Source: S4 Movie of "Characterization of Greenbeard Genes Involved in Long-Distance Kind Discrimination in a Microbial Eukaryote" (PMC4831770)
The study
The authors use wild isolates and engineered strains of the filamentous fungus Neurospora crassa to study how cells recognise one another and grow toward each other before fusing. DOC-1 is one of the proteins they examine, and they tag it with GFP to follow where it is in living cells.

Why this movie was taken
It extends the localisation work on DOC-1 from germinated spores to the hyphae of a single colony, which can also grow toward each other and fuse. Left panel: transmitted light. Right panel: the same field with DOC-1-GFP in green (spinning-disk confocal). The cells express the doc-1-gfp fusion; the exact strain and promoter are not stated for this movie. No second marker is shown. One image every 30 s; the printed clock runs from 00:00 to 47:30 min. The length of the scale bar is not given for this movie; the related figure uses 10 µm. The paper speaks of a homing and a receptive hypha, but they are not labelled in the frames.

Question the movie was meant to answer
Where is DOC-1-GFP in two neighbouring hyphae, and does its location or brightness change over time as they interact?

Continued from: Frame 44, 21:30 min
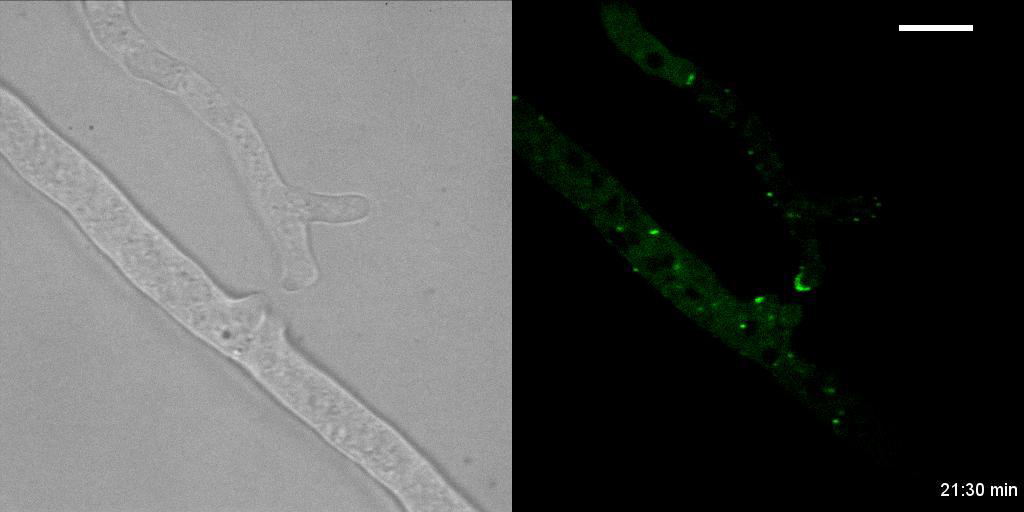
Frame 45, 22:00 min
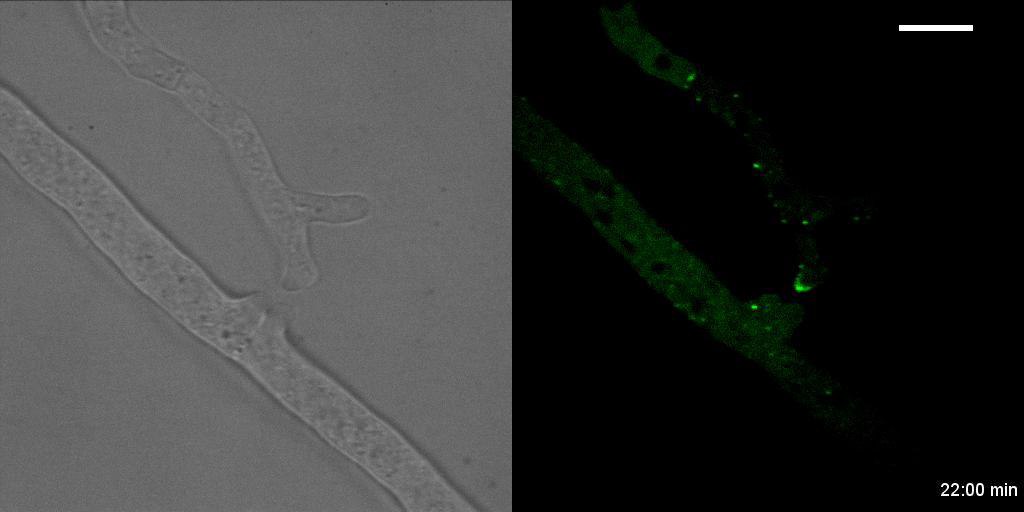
The wide hypha has almost completed its second release. Within 30 s most of its remaining puncta vanish on both sides of the cross-wall, leaving nearly even soluble DOC-1-GFP that fills both lobes and outlines the organelles that exclude it. One bright punctum persists near the lobe before the septum, slightly displaced from its last position, so it is probably mobile or a different cluster rather than part of the tethered patch. The speed and breadth of the loss suggest a compartment-wide switch, probably in what holds clusters together, rather than removal from the receptive site alone.

The narrow tip keeps its crescent, now weighted more toward the very front, with a small punctum on the flank behind. Its rear stays diffuse behind the same sharp boundary, where transmitted light now hints at a cross-wall, strengthening the idea that a septum limits the switch. Neither the tip nor the lobes measurably advance.

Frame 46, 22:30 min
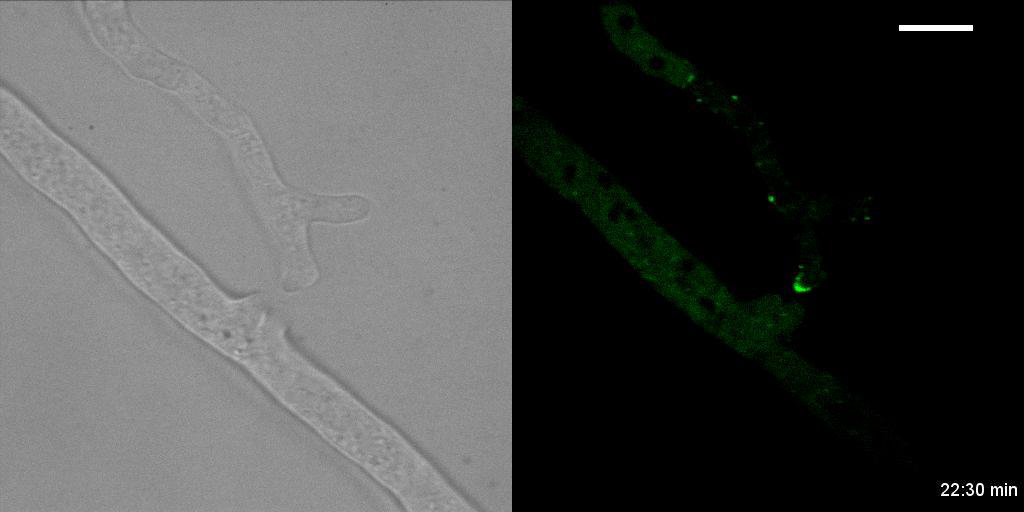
The wide hypha has completed its second release of DOC-1. Its last bright punctum, near the lobe before the septum, is gone, leaving both lobes and both compartments with nearly even soluble DOC-1-GFP around clearer organelle-shaped gaps. Release took about 3.5 min from the first beading of the arcs at 19:00, with the steepest loss of puncta in its last 1.5 min. Cortical fragmentation probably comes first, followed by dissolution throughout the cytoplasm.

The narrow tip is holding DOC-1: its crescent stays at the front and the side nearest the lobes, slightly thicker there, and the small flank punctum keeps its place, so both are probably tethered. Farther back, puncta are rearranged: those at the fork have disappeared, a bright one lies just behind it, and the branch pointing away shows several near its tip. These are probably mobile clusters, but 30 s steps cannot establish their paths. The rear remains diffuse behind the probable septum, and neither partner measurably advances.

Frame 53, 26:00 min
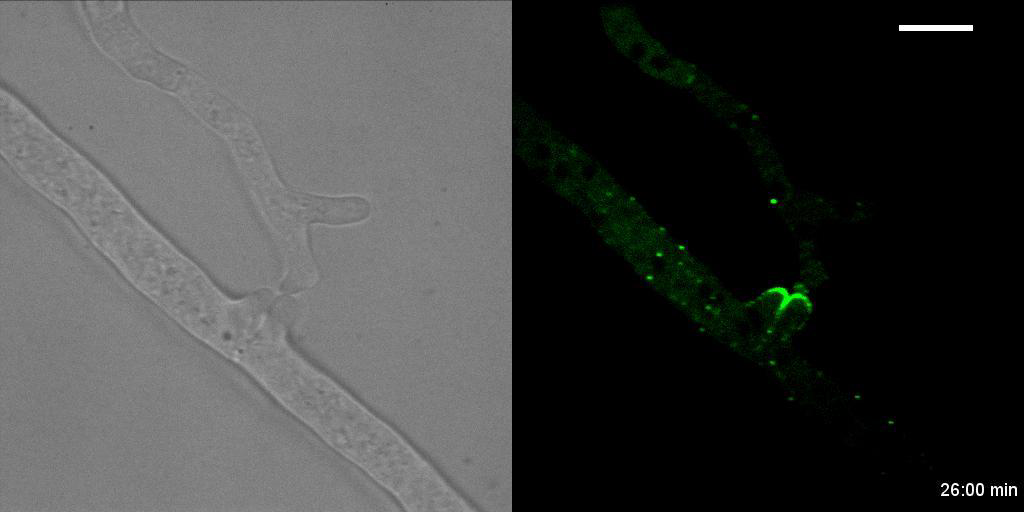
The wide hypha has begun its third round of DOC-1 recruitment and its lobes now meet, or nearly meet, the narrow tip. A faint rim appears on both lobes around 23:00 to 23:30, about 10 minutes after the previous round began. It brightens fast between 24:00 and 25:00 into continuous arcs that join in the notch, with a short stem into the septum. Cytoplasmic puncta become numerous only by 26:00, so the lobe cortex probably captures soluble DOC-1 directly rather than waiting for preformed clusters.

The narrow tip's crescent turns beaded at 23:30, shrinks by 24:00 and leaves only weak signal beside the lobes by 26:00, another overlapping handover. Its front part becomes diffuse, though a bright punctum remains near the fork.

The lobes have lengthened by roughly a fifth of the wide hypha's width since 22:30, and the gap closes in transmitted light from about 24:00. Since 13:30, most of that closure has come from the lobes and about a quarter from the narrow tip, so both partners grow, unequally. Nothing yet shows fusion: each hypha keeps its own DOC-1 state.

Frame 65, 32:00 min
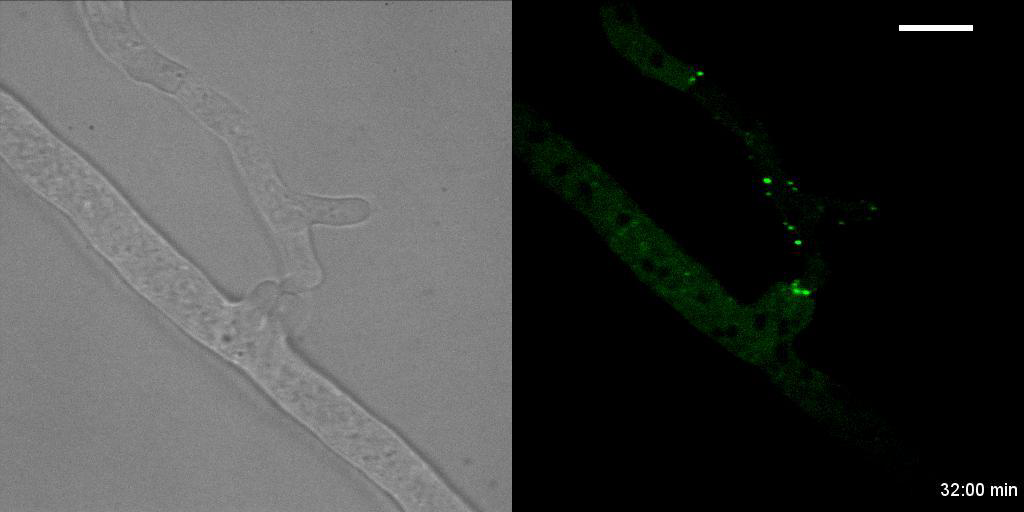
The hyphae complete a third exchange of states, now with the lobes and narrow tip apparently in contact. The wide hypha holds its arcs through 29:00 while bright puncta multiply in both compartments, many along the flanks, so these puncta are not simply debris from a dissolving patch. By 30:00 the arcs have broken into beads, clusters thin out by 31:00, and by 32:00 soluble DOC-1-GFP fills lobes and hypha almost evenly. This release ends about 10 minutes after the last, so contact has not obviously altered the rhythm.

As the clusters dissolve, a faint transverse DOC-1-GFP line appears across the wide hypha well behind the lobes, at about 31:00 to 32:00, and the soluble signal is brighter on its lobe side. No line was seen there before, so it may be a new septum forming, although transmitted light does not resolve a wall.

The narrow hypha stays diffuse until about 29:00, gains faint puncta at 30:00 and bright ones by 31:00. DOC-1 then forms a short, compact bar at the contact zone instead of a broad crescent. It probably belongs to the narrow tip, given the timing, but a remnant of the lobes' patch cannot be excluded. The hyphae's opposite states argue against open cytoplasmic mixing, so fusion is not evident.

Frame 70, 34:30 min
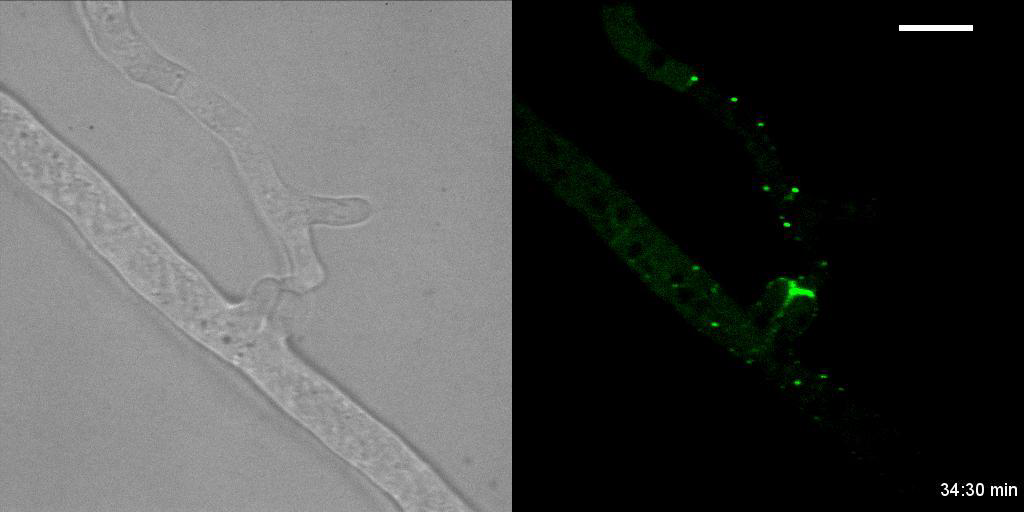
The wide hypha has started its fourth round of DOC-1 recruitment, about 10 minutes after the third, so the rhythm continues despite apparent contact. Its cytoplasm stays diffuse to 33:00. From 33:30 the bar at the contact zone thickens and a faint rim outlines the lobes, and by 34:30 a bright Y-shaped patch covers their contact face, with a weaker stem down between them toward the septum. The rest of the lobe rim stays faint, so recruitment is probably now focused on the contact.

Cytoplasmic clusters again follow the cortical patch: puncta appear near the lobes at 34:00 and in the compartments on both sides of the septum by 34:30. None appear behind the new transverse DOC-1-GFP line, which persists faintly. If it is a septum, it may now limit how far clustering reaches; the MAK-2 scaffold HAM-5 also forms oscillating puncta in fusing hyphae, and septa can restrict that oscillation (PMC4238974). Spread from the contact that has not yet reached the rear remains possible.

The narrow hypha has not yet released DOC-1, as bright puncta still line its front part. Both partners therefore carry clusters, and the bar could contain DOC-1 from both. This overlap resembles earlier handovers, and no pore or cytoplasmic mixing shows fusion.

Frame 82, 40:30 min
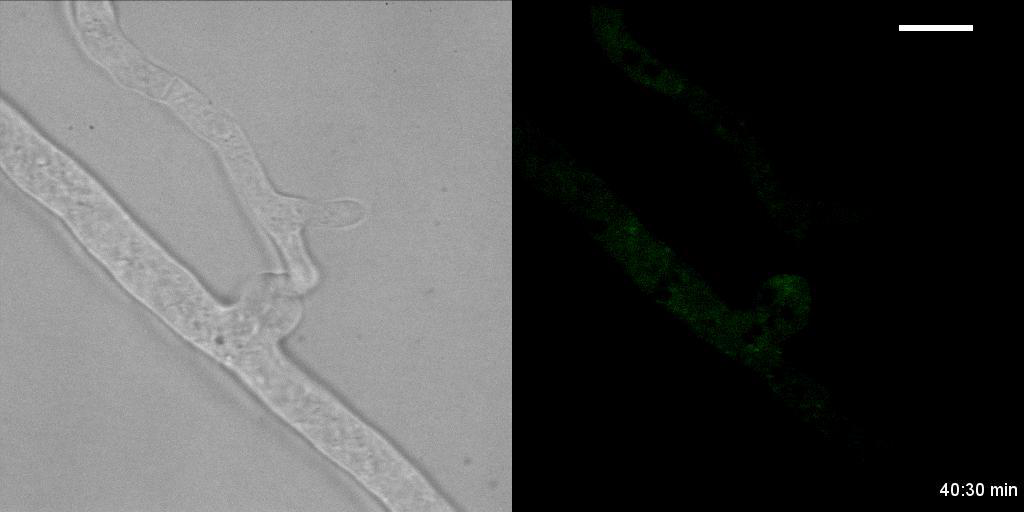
The wide hypha completes its fourth cycle of DOC-1 recruitment and release. Its Y-shaped patch holds through 37:30 as the stem becomes beaded and large puncta multiply near the lobes and ahead of the septum. By 38:30 the stem is gone and the contact bar is breaking up. Few clusters remain at 39:30, and DOC-1-GFP is diffuse by 40:30, roughly keeping the rhythm. Because the bar dissolves with the rest, it probably belonged mainly to the wide hypha in this phase.

This cycle stops at the transverse DOC-1-GFP line behind the lobes. The line is sharp and beaded at 35:00, and puncta crowd on its lobe side, but none form behind it, where the diffuse signal also stays nearly constant. In the three earlier rounds, puncta filled both stretches, so the rear has left the oscillation. A newly formed septum that restricts exchange is the likeliest explanation, though its wall is not resolved. Gradual spread from the contact no longer explains the empty rear.

The narrow hypha has released its puncta by 36:30, opposite to the wide one. Only a faint spot near its tip at 39:30 hints at return, and by 40:30 neither hypha shows a clear patch. Both are dimmer then, so focus or bleaching could hide weak recruitment. The lobes look like one dome in DOC-1-GFP, but at 39:00 transmitted light still shows a dividing line between them. Nothing shows fusion with the narrow tip.

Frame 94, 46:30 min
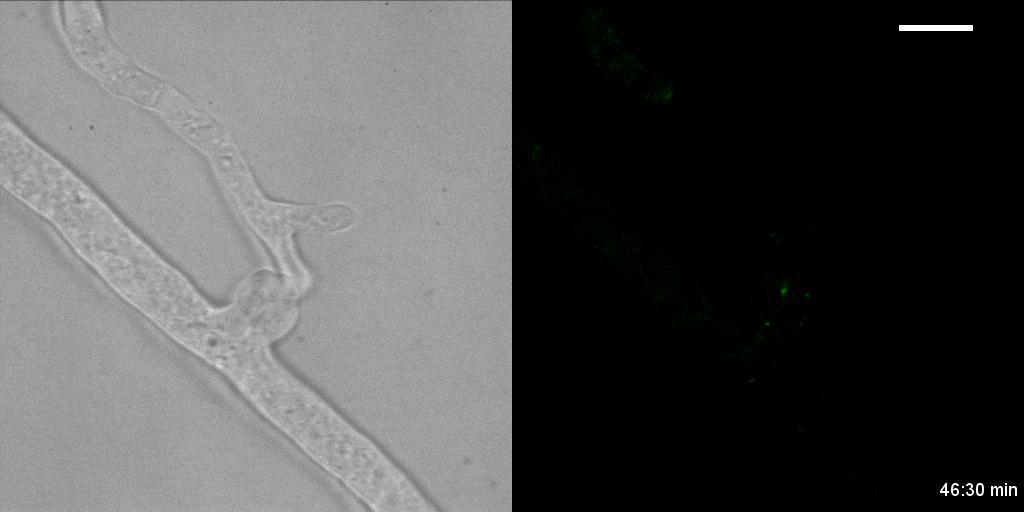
The partners have lost their clear opposition. Both the wide hypha and the front of the narrow one hold mainly diffuse DOC-1-GFP through 42:30, so the narrow tip's expected return near 40:00 is weak or missing. At 43:30 a short line forms where the tip meets the dome, then becomes a few bright puncta by 44:30, with others along the dome's edge and, by 45:30, beside the narrow tip. The timing fits a fifth round in the wide hypha, but no broad arc forms and its cytoplasm stays diffuse, so these clusters could belong to either partner.

The exchange may be winding down after contact, but fusion is not shown: no pore or mixing is visible. In other Neurospora hyphae, HAM-5 puncta oscillate in step in both partners after fusion (PMC4238974), and no such shared rhythm appears here. The almost total loss of diffuse signal by 46:30 affects even the narrow hypha's rear, so a focus change is likelier than a real loss.

The transverse DOC-1-GFP line behind the lobes persists and is clearest near 43:00, with brighter soluble signal on its lobe side, strengthening the case for a new septum. Within the dome, a dividing line runs from the old septum toward the contact through about 44:00. The two lobes therefore probably remain separate, each belonging to its own compartment.

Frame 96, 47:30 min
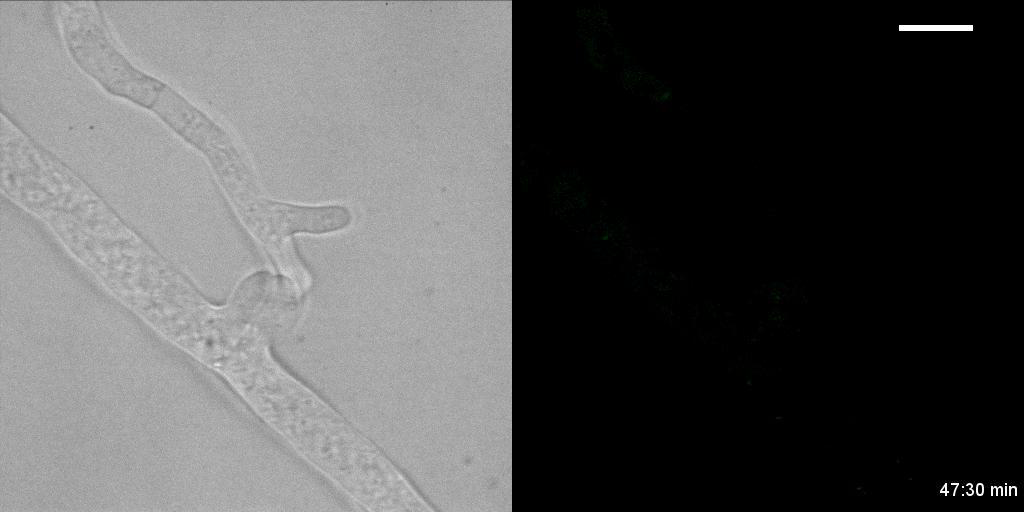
The movie ends with the two hyphae in contact but not visibly fused, and with no readable exchange of DOC-1. A few DOC-1-GFP puncta remain in the dome at 46:30, some lie near its base and farther along the wide hypha at 47:00, and almost none are left at 47:30. Transmitted light shows the focal plane shifting between these images, so the loss cannot be read as a release, nor the changed places as transport.

The changing focus does help with anatomy. At 47:00 lines still run through the dome, consistent with two separately walled lobes rather than one merged outgrowth. In the narrow hypha, a clear cross-wall at 47:30 coincides with the front edge of the faint DOC-1-GFP behind it, supporting a septum that separates the two DOC-1 states.

The early antiphase alternation stands; whether contact ended it remains open.

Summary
Two hyphae of one Neurospora colony alternately recruit DOC-1-GFP to the sites where they face each other. At 00:00 the narrow hypha holds puncta at its tip while the wide one loses the last of an earlier set of clusters. From about 03:30 the wide hypha builds a patch on its facing cortex and septum, and by 06:00 the narrow tip has become diffuse. The states swap by 11:00 and keep alternating: the wide hypha begins new rounds near 13:00, 23:00 and 33:30, roughly every 10 minutes, with overlapping handovers. During release, patches break into beads, puncta disappear and soluble DOC-1-GFP rises, so DOC-1 probably cycles between cortical clusters and a cytoplasmic pool. The wide hypha's facing wall bulges from about 09:30 into two lobes flanking its septum, which keep lengthening and appear to touch the slowly advancing narrow tip between about 24:00 and 26:00. From about 31:00 a transverse DOC-1-GFP line, probably a new septum, crosses the wide hypha behind the lobes, and the fourth round stops there. Alternation continues after apparent contact but becomes unclear after 40:30. No fusion is visible, and focus shifts make the final loss of signal unreadable. A signal exchanged between the hyphae probably coordinates the rhythm, but the movie does not show it.

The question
The movie answers this clearly until about 36:30, and only partly afterwards. DOC-1-GFP occupies the facing cortex of each hypha, septa, cytoplasmic puncta and a diffuse pool, and its location and local brightness change repeatedly. The hyphae are mostly in opposite states: narrow tip loaded at 00:00, wide patch at 07:30, narrow crescent at 11:00, wide arcs at 17:30, narrow crescent at 22:30, wide arcs at 26:00. A less certain narrow phase at 32:00 and another wide phase at 34:30 to 37:30 follow. The wide hypha completes four rounds, after the end of an earlier one. The period resembles the 9 to 10 min return of DOC-1-GFP to a germling tip in the companion movie. The antiphase tip and receptive-site pattern matches the MAK-2 scaffold HAM-5 in fusing hyphae (PMC4238974). The movie does not show whether DOC-1 drives the attraction, which hypha is homing, or whether contact ends the exchange.

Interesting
1. Compartments on both sides of the wide hypha's septum form lobes and load DOC-1 together (15:00 to 26:00). They may read one shared signal or be coupled through the septal pore; HAM-5 oscillations can be coordinated across several compartments (PMC4238974). The synchrony is clear, its cause unknown. Blocking the pore by laser wounding, which triggers Woronin-body plugging, would test coupling.

2. A stretch of the wide hypha drops out of the rhythm. In rounds one to three, puncta form both ahead of and behind the place where the transverse line later appears; in round four they form only ahead of it, and the diffuse signal behind stays nearly constant. A new septum probably isolates the rear, as septa can restrict HAM-5 oscillation (PMC4238974), and the narrow hypha's rear likewise stays diffuse behind a cross-wall. The confinement is clear; the septum is inferred, since its wall is not resolved. A wall stain with photoactivated DOC-1 would test whether exchange stops when this septum forms.

3. The wide hypha supplies most of the growth that closes the gap, about three quarters between 13:30 and 25:00, although the narrow tip also recruits DOC-1 repeatedly. The amount of DOC-1 recruitment may therefore not set the rate of extension. This asymmetry is clear in this single pair, its generality unknown. Measuring growth against DOC-1 phase in many pairs, with a secretory-vesicle marker, would test it.

